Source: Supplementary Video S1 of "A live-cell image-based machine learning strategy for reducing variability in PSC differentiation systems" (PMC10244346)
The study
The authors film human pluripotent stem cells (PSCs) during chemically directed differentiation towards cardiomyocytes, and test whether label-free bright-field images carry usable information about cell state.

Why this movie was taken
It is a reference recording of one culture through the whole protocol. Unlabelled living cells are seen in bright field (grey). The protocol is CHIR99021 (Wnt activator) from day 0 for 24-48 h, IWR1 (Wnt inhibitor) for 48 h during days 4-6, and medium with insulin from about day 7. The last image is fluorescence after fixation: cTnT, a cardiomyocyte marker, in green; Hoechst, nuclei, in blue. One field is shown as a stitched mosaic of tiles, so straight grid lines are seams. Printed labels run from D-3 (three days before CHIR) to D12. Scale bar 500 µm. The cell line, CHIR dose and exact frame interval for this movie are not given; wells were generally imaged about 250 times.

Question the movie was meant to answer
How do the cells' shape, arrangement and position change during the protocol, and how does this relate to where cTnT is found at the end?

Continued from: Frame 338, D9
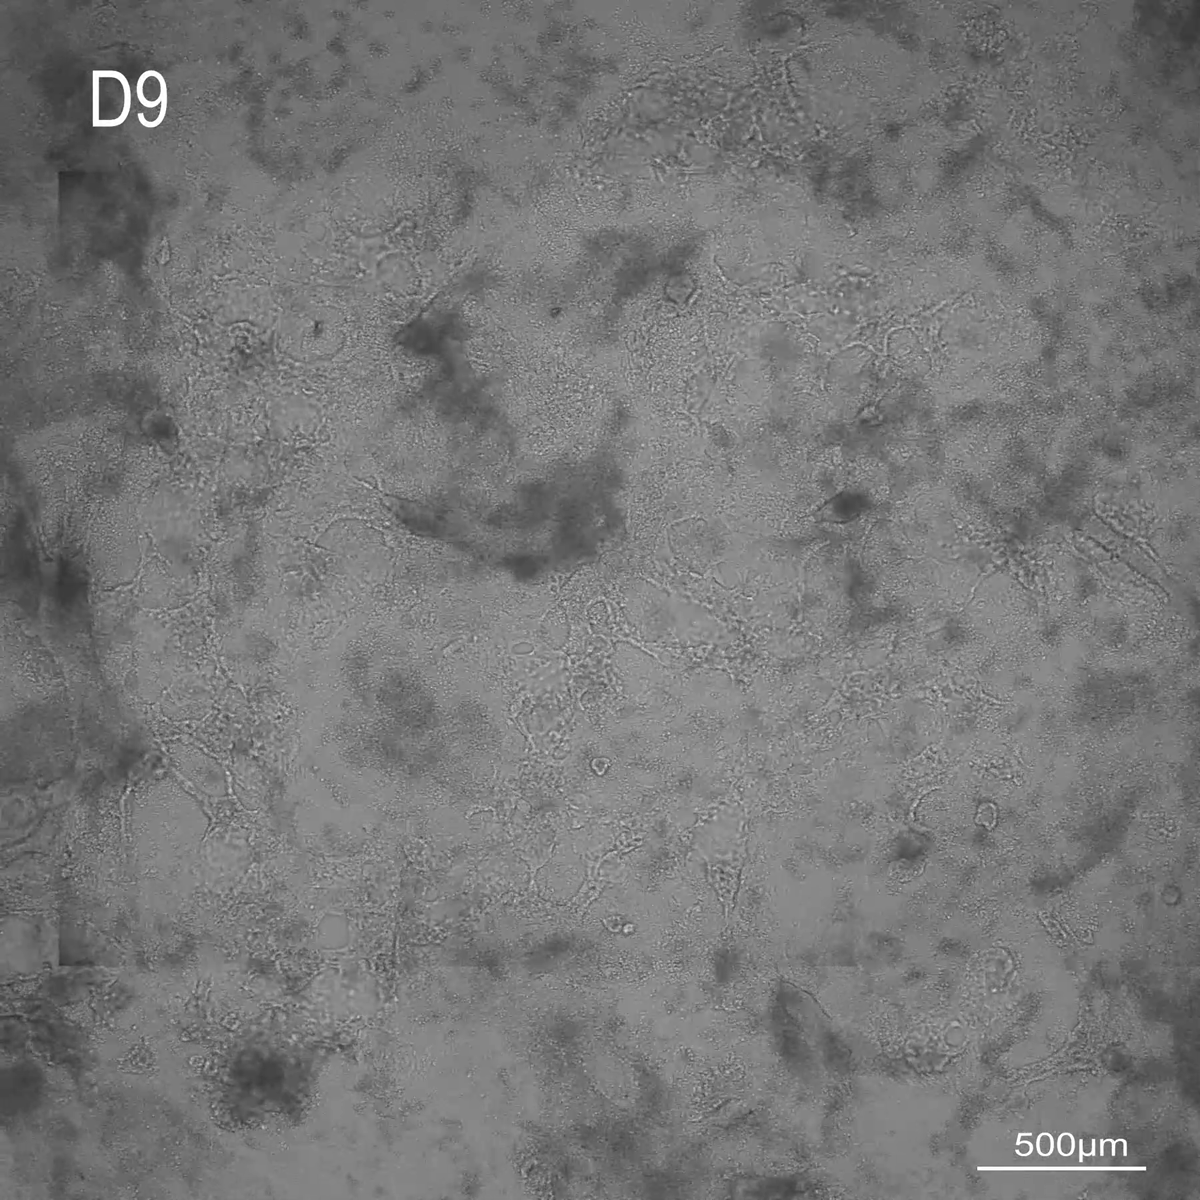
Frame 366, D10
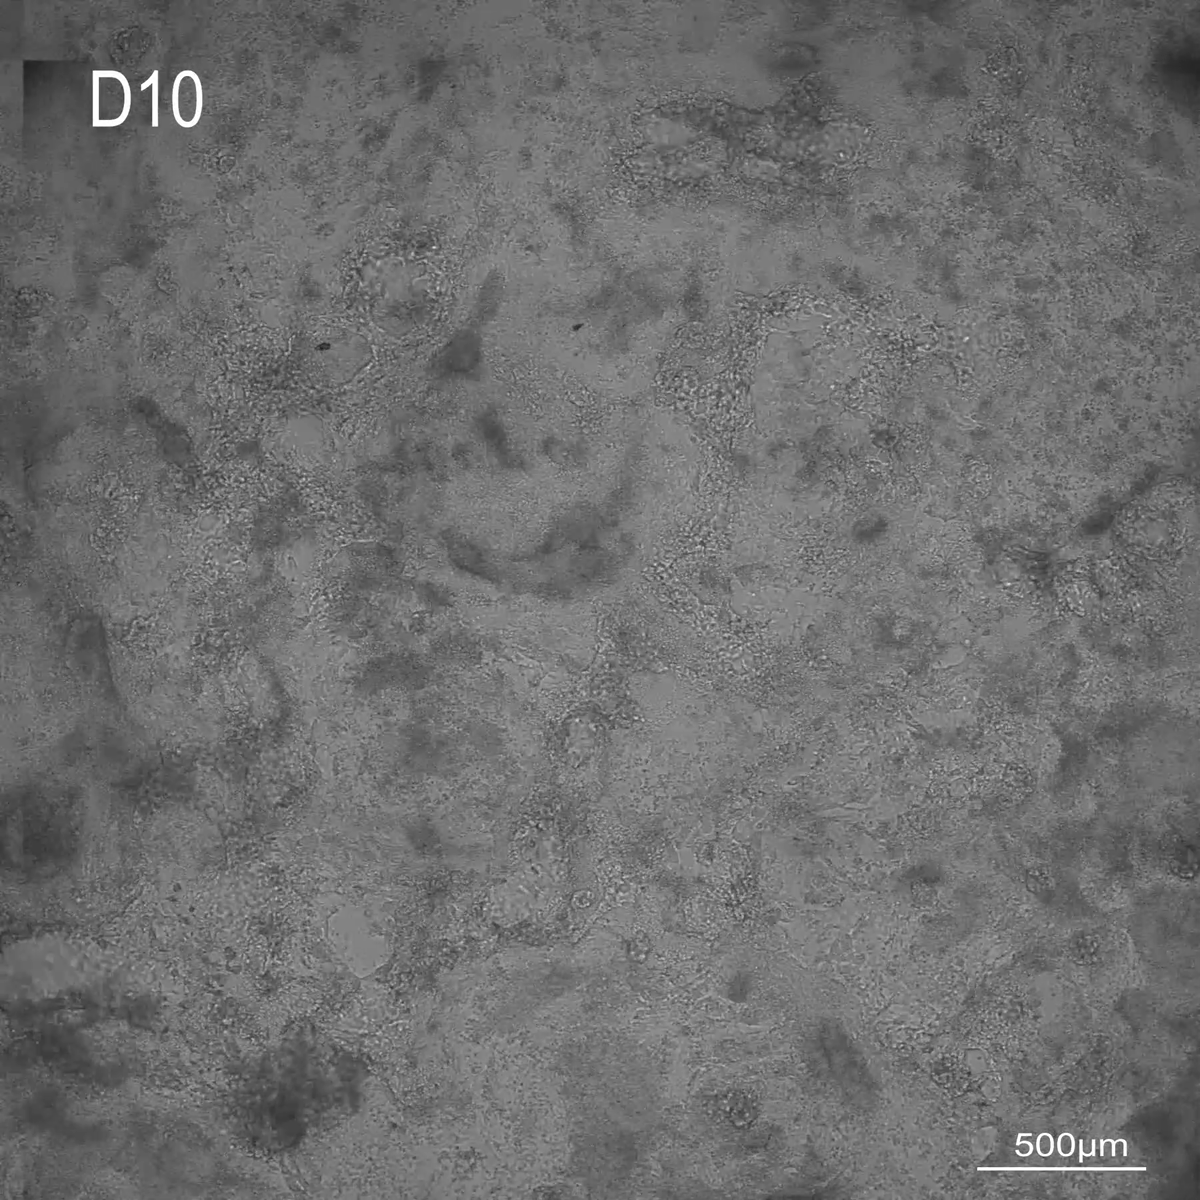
The strand network dims abruptly as D10 begins but keeps its layout, and relief then returns as broader, granular belts. At the label change the field shifts by about 80 µm, cords and ridges lose contrast, and the central domain fades to a pale crescent with a compact node above it. Yet beside the left-hand dense tissue the node, its downward cord and the diagonal side of the angular frame remain where they were, so this part of the network did not come apart. A new focal plane after handling, perhaps with loss of loosely held cells, explains the fading better than a general release of tension, though some slackening is possible.

The later change is mostly progressive. Bumpy cells become distinct around the upper-left openings, then in a long belt right of the crescent bordering smoother areas, before a final step sharpens the whole layer. Cells there are probably contracting, rounding or piling up beside thinner sheet, although slow focus drift could add contrast. The crescent and lower-left cluster also keep their places. The load-bearing cords I inferred at D9 were therefore at least partly durable. Neither beating nor cTnT can be judged here.

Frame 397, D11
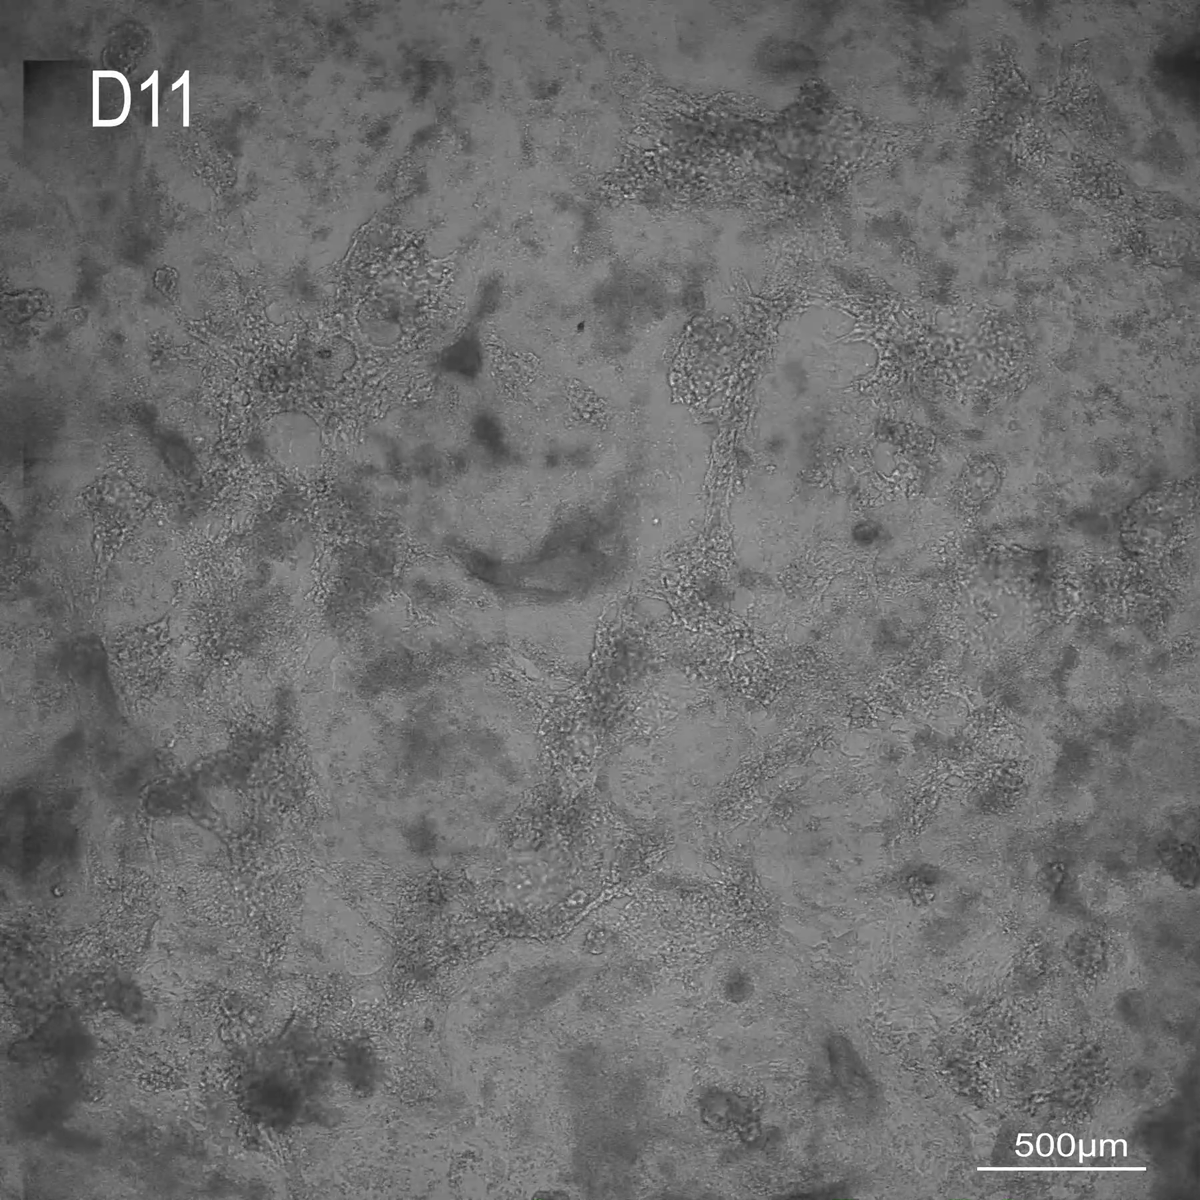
The tissue is drawing its granular belts into narrower, denser cords. Contrast softens partway through D11, then the change builds gradually over the second half. The belt right of the crescent thins at its waist to roughly 100 µm, about half its earlier width or less, while its ends thicken, and the lower-left strand condenses above a taut, curved edge. Actomyosin contraction, with cells moving or being pulled into the cords, would thicken them and leave thinner, smoother tissue between. Narrowing is harder to explain by focus drift than sharpening alone, so this is probably a real gain in tension, and it continues the network seen at D9 rather than starting a new one.

Not every opening widens. The upper-centre patch becomes more evenly dense, and the sharply rimmed hole above the lower-left cluster narrows, then loses its rim as faint texture appears inside, so thin cells are probably covering it. The crescent and its node stay put. This stability could suit cardiac tissue, but stromal cells could also contract and anchor this way.

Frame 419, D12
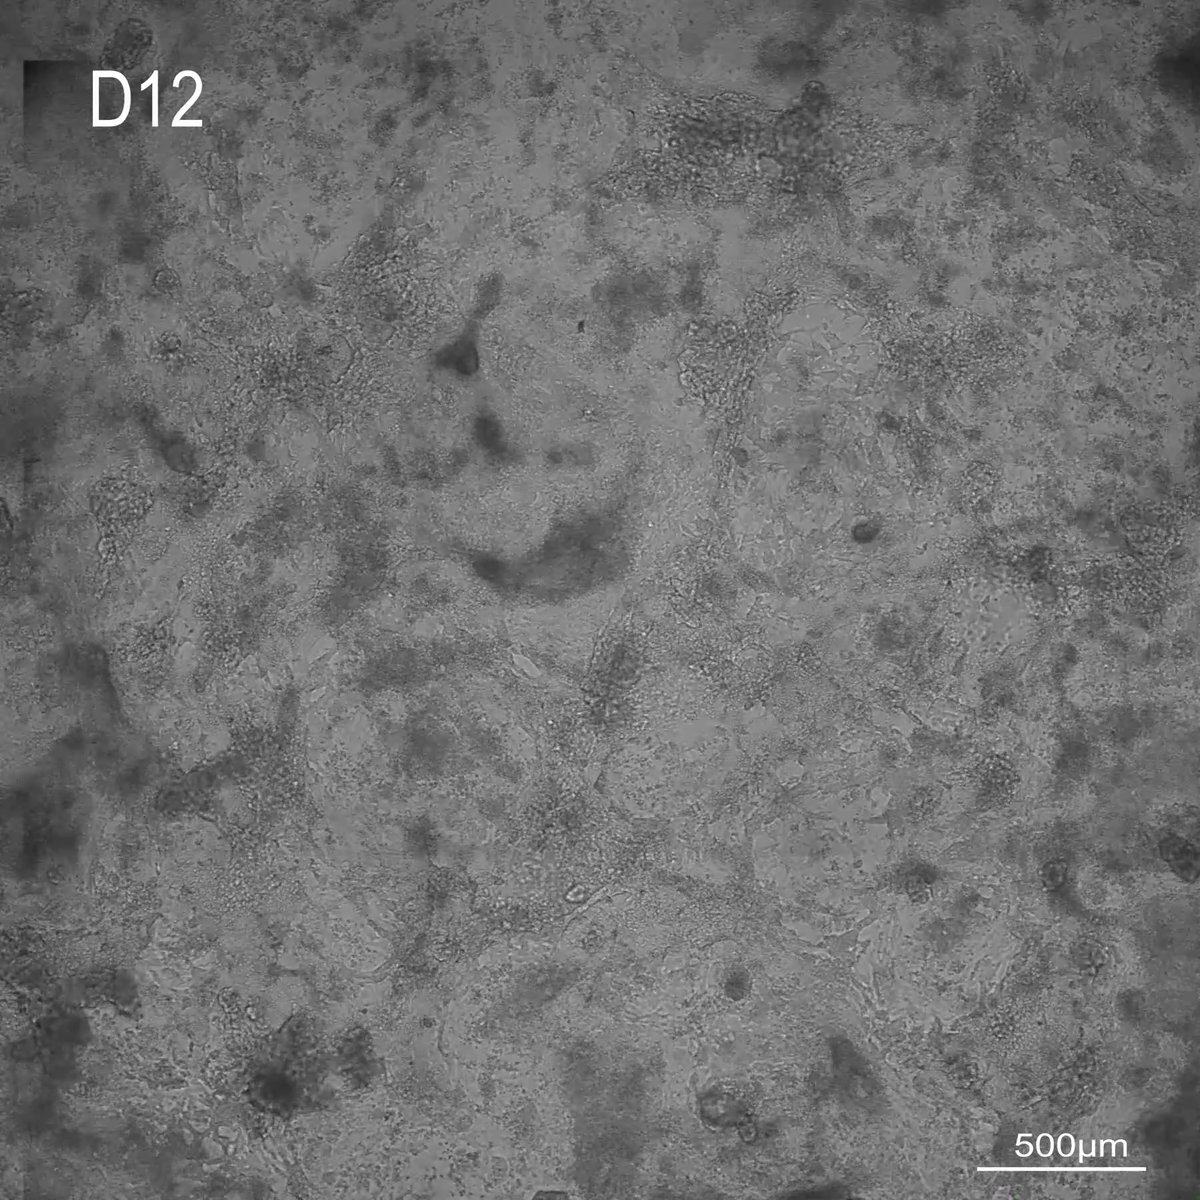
The raised cords lose their visible relief partway through D12 while the tissue itself holds its position. They stay distinct for several frames after the label change, then fade in one step and alter little after that. The belt right of the crescent loses its continuous waist, leaving granular patches at its ends, and bumpy cells between the lower-left masses give way to smoother texture. Thin, elongated outlines, probably of flat or spindle-shaped cells, now show in places, especially at lower right.

Dark particles carried by the layer move about 10 µm or less at this step, far less than during the D8 tightening, so a widespread recoil is unlikely. A focal plane closer to the dish would look like this; cord cells may also have flattened, or loosely held ones washed away to expose a layer beneath. The cords I saw rebuilding at D11 may therefore still be there. The crescent, its node and the lower-left cluster hold position, and their blurred darkness suggests thickness. They are plausible sites for cTnT, but only the stain can show whether they, the cords, or the flatter layer are cardiac.

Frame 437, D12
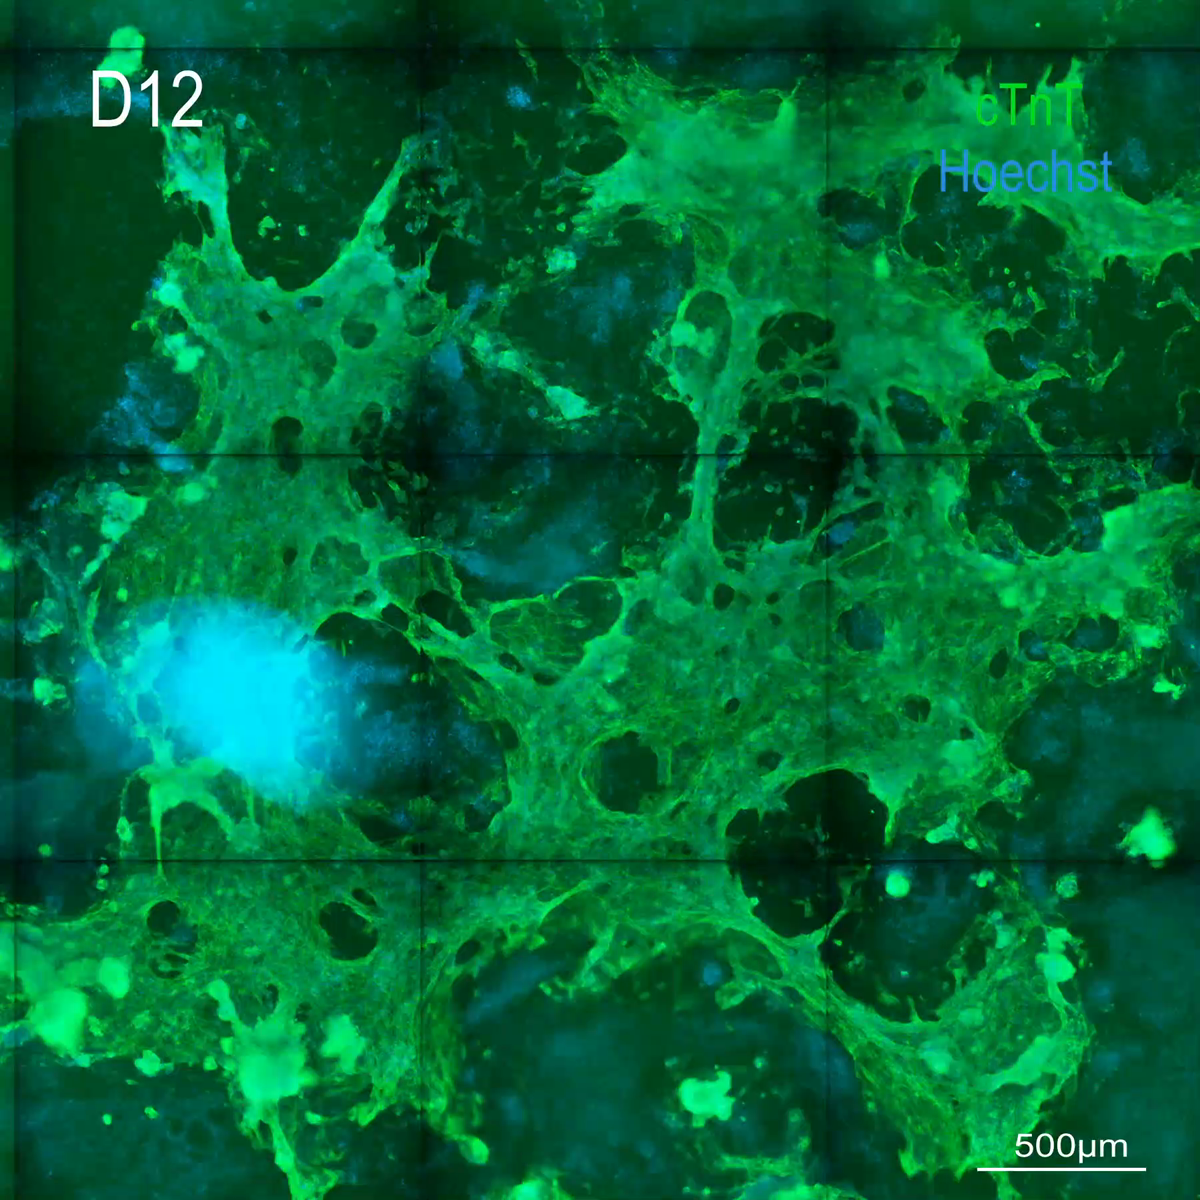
The culture has produced an extensive, connected network of cardiomyocytes, although cTnT probably accumulated over earlier days. Before fixation the living layer keeps its layout and only loses some contrast; then the picture switches to cTnT alone, with Hoechst added afterwards. cTnT-positive sheets, joined by aligned strands, surround negative gaps, from about 150 µm to more than 500 µm across.

The stain supports one of my predictions and corrects another: the lower-left cluster is strongly cTnT-positive, but most of the crescent and its node falls in tissue with little cTnT, so thickness and stable anchorage did not mark cardiac fate. The cords did. The belt right of the crescent follows a cTnT strand closely, the granular upper-centre patch lies on a positive sheet, and the node with its downward cord beside the left-hand dense tissue matches a cTnT-positive star with a long spike. The D11 belts were therefore largely cardiac tissue, and they outlasted their loss of relief on D12.

Hazy Hoechst signal in several gaps suggests cTnT-negative cells there, probably stromal or incompletely differentiated; other gaps may be bare or washed clear. The intense Hoechst glow at left, lacking resolved nuclei, is probably out-of-focus material. One endpoint cannot trace these myocytes to particular early colonies.

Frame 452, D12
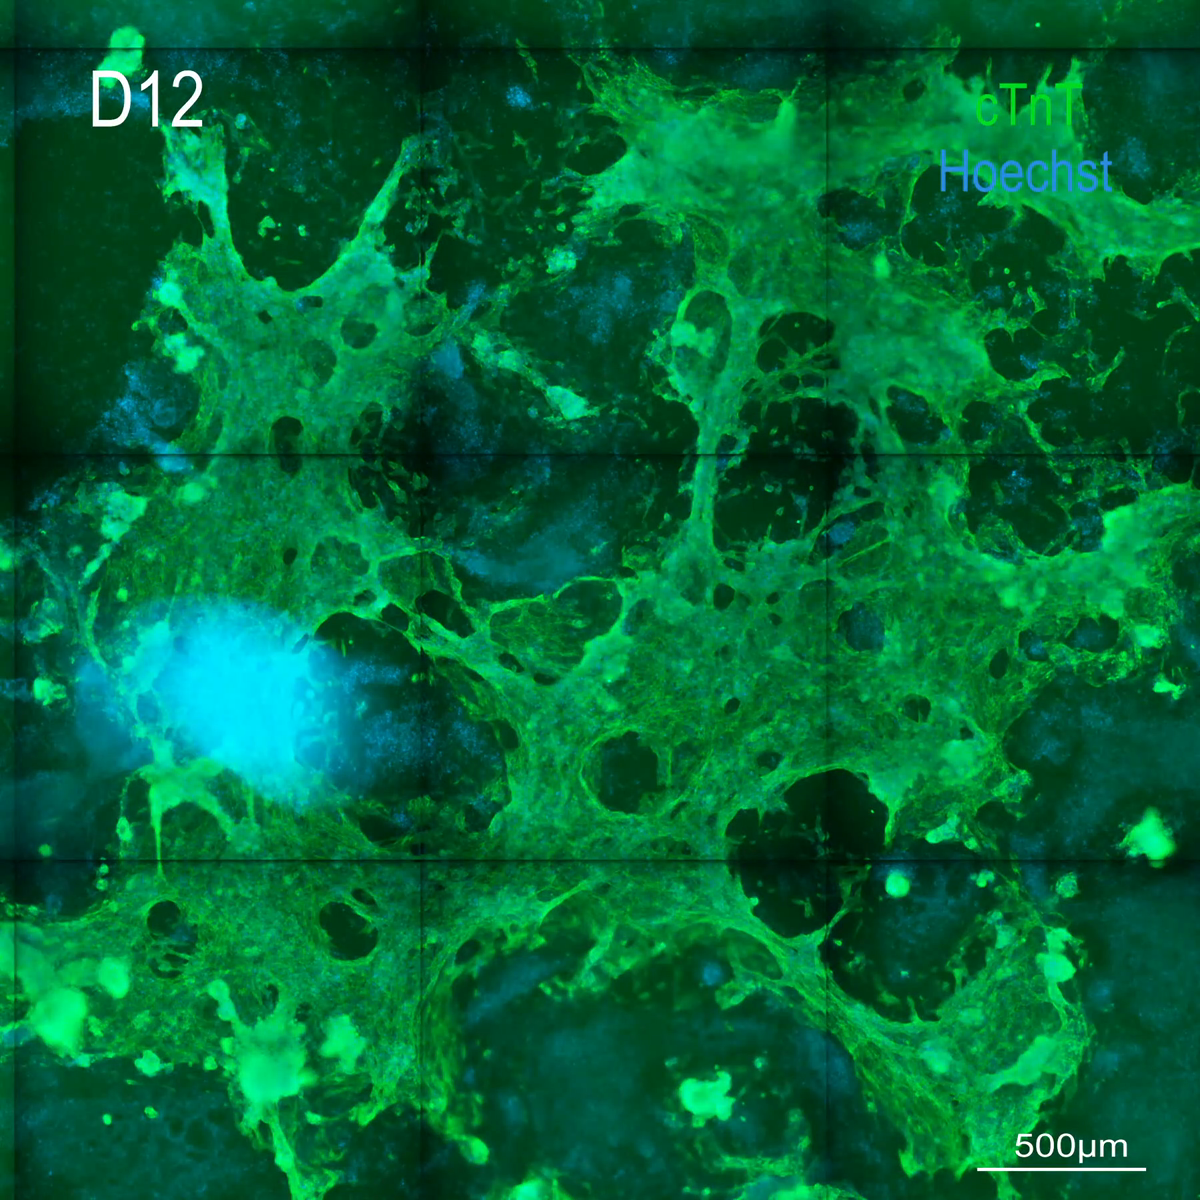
The tissue is fixed, so nothing moves or differentiates here. The cTnT network, its gaps and the Hoechst glow are identical throughout, which fits one endpoint image being held and adds no information about timing or beating.

The still pattern does show organisation. cTnT-positive cells form broad sheets, and fine streaks of signal run along the connecting strands and curve around several gap rims. Myocytes probably elongated and aligned along lines of tension there, as cardiomyocytes do in other cultures, though sarcomeres are not resolved at this scale.

I should qualify my reading of the lower-left cluster: its brightest rounded clumps could owe much of their signal to thickness, or to dye trapped in dying cells, so brightness alone does not mean more cTnT per cell. The continuous, textured sheets are firmer evidence of cardiomyocytes. Their patchiness shows that one shared protocol gave locally different outcomes, without revealing when those differences were set.

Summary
Human PSCs grew as cohesive colonies that attached, spread and fused from D-3 to D0. Under CHIR (D0-D2), broad sheets became granular and their margins drew inward around bare gaps. Through D2-D3 the sheets lost rounded cells and tore into clusters, and dispersed cells filled the gaps. This fits the migratory mesoderm that Wnt activation induces in other work, though no fate marker was imaged. Thick masses were mostly lost at D4, when IWR1 was due, leaving a near-continuous layer. By D7 this held dense domains separated by thinner tissue. On D7-D9 the thinner tissue tightened abruptly and eased slowly several times; particles carried by it moved and turned, so this was real deformation, probably actomyosin tension set off by handling. A refractile cord network appeared on D8 and kept much of its layout; its fading at D10 and D12 was probably largely focus. At D12, cTnT revealed a connected cardiomyocyte network with aligned strands and large negative areas. Fluorescence was taken only at the end, so the movie does not show when cTnT first appeared, and beating could not be judged.

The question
The movie answers it largely by position. First, cTnT lies mostly where the D2 sheets were not: about 68% of former gap area is cTnT-positive, against 35% of former sheet area, more contrast than any mirrored or shifted map gave. Another well from the same study shows the same tendency more weakly. Second, the D7 dense domains mostly follow the negative areas. Third, from D8 the refractile, granular texture begins to match the final cTnT map, and by D11-D12 the match is close, down to single strands and a node with its cord. The flat, cobbled patches between cords mostly become gaps. Early geometry therefore still mattered. Cells were not tracked, and the D2 match depends on correcting several field shifts.

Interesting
First, cTnT favours D2 gaps. Cells that migrated there may have met more suitable density or signalling, or later conditions there may have favoured cardiac fate. Density-dependent CHIR toxicity and differentiation in other work [PMC5989659] fit either. I am confident of the pattern, but not its cause. Sparse lineage labelling, MESP1 staining at D3 and micropatterned gaps would test it.

Second, the long-lived dense crescent and the domain below it are largely cTnT-negative. They could be non-cardiac descendants of D2 sheets, although poor antibody penetration or tissue loss during staining could mislead. I am moderately confident they are non-cardiac. Confocal sections with stromal, endodermal and pluripotency markers would help.

Third, cords visible from D8 prefigure cTnT strands, and cTnT streaks curve around openings. Contracting myocytes may draw back from flatter cells and so open the holes, or tension may align the myocytes. The match is clear; the cause is uncertain. Fast imaging of a cTnT reporter, with laser cutting or reversible myosin inhibition, could separate these.

